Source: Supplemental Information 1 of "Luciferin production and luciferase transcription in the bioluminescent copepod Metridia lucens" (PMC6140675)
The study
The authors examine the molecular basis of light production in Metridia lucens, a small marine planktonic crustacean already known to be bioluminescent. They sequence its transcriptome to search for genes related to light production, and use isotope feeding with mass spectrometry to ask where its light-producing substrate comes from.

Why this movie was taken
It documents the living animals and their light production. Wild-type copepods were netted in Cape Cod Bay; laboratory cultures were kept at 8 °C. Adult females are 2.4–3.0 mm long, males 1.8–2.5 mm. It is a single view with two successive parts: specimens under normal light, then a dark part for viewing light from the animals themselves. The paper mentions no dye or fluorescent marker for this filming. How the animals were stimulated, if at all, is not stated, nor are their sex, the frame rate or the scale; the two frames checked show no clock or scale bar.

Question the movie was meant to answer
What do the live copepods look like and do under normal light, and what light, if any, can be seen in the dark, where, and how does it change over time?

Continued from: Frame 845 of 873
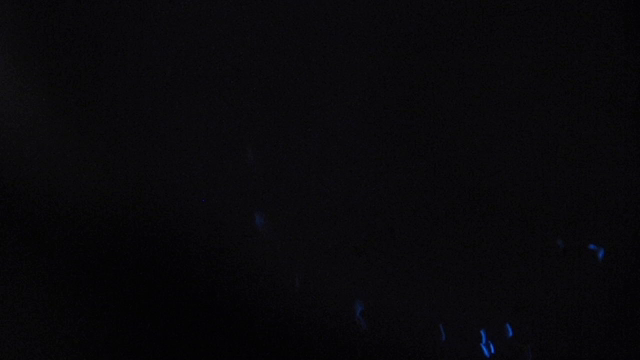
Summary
*Metridia lucens* cruises by steady limb beating, jumps when disturbed, and makes light by mixing luciferase with coelenterazine from epidermal glands. Under external light, one copepod glided in a broad loop with antennules spread (frames 1–255) while another stayed head-down, flicking its urosome about every 30–45 frames and driving a head-to-tail current that moved particles. The cruiser stalled at the other's tail by about 291 and kicked at 317–319. The stationary animal lunged with antennules folded (331–333, 517–519) and fell back both times. One of the neighbour's antennules lay across its urosome for a long time, but came free without visible resistance at 521. Further jumps followed (521–525, 531–533), and both burst apart, the neighbour apparently first (555–559), and went quiet by 603. Brief tangling is therefore likelier than a mating grasp.

The dark part opened with patchy sources lit (605). Light then came as separate discharges, some fading within about ten frames and others lasting 25 to more than 30, with near-dark lulls (647–675, 733–735, 785) and renewed bursts. Some sources left tracks, probably from glowing animals moving during the exposure. The last group faded gradually, one compact source remaining until 871, before the view swung away at 873.

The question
The movie answers it partly. It clearly shows what the copepods look like and do in normal light: translucent oval prosomes, narrow urosomes and long antennules (frame 1), cruising (1–255), close interaction (291–555) and abrupt escape-like jumps (331–333, 517–519, 555–559). It also clearly shows light in the dark, as small local sources that flare, fade and recur (605–871; for example 699 and 795).

Where on the body the light arises is not shown, because no outlines are visible in the dark; gland groups are inferred from paired sources. Secretion left in the water is possible but unproven. The trigger is unknown, and the view moves almost throughout the dark part, which confounds some tracks.

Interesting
1. Renewed light after lulls, and unequal durations (605–645, 761–785, 837–871). One cluster that kept its place peaked twice, near 767 and 775. Glands may hold reserves, or fresh glands or animals may take over; *Metridia* luciferases with sharp and with long-lasting emission are known from another species (PMC12902078). I am confident that emission recurs, but not about its source. Filming single animals with infrared outlines and counted, controlled stimuli would separate these.

2. Paired parallel tracks while other sources stayed compact (721, 745, 833–837). Two gland groups may fire together on one darting animal, linking discharge to escape. Confidence is moderate, since the view also shifted. High-speed infrared and low-light filming could align leg strokes with light onset, and drifting tracer beads would help separate secretion from glands.

3. What sets off the jumps. The first lunge (333) came within a few frames of a drifting filament touching the antennule base, as well as with the neighbour at the tail; the second (519) followed the neighbour's jolt; slow approach alone brought none (149–255). Contact or close flow may be needed. The recoils are clear but their cause is a guess, and at 521 the neighbour's antennule was already free. A probe brought near at set speeds, in clean water and filmed from the side, would test this.

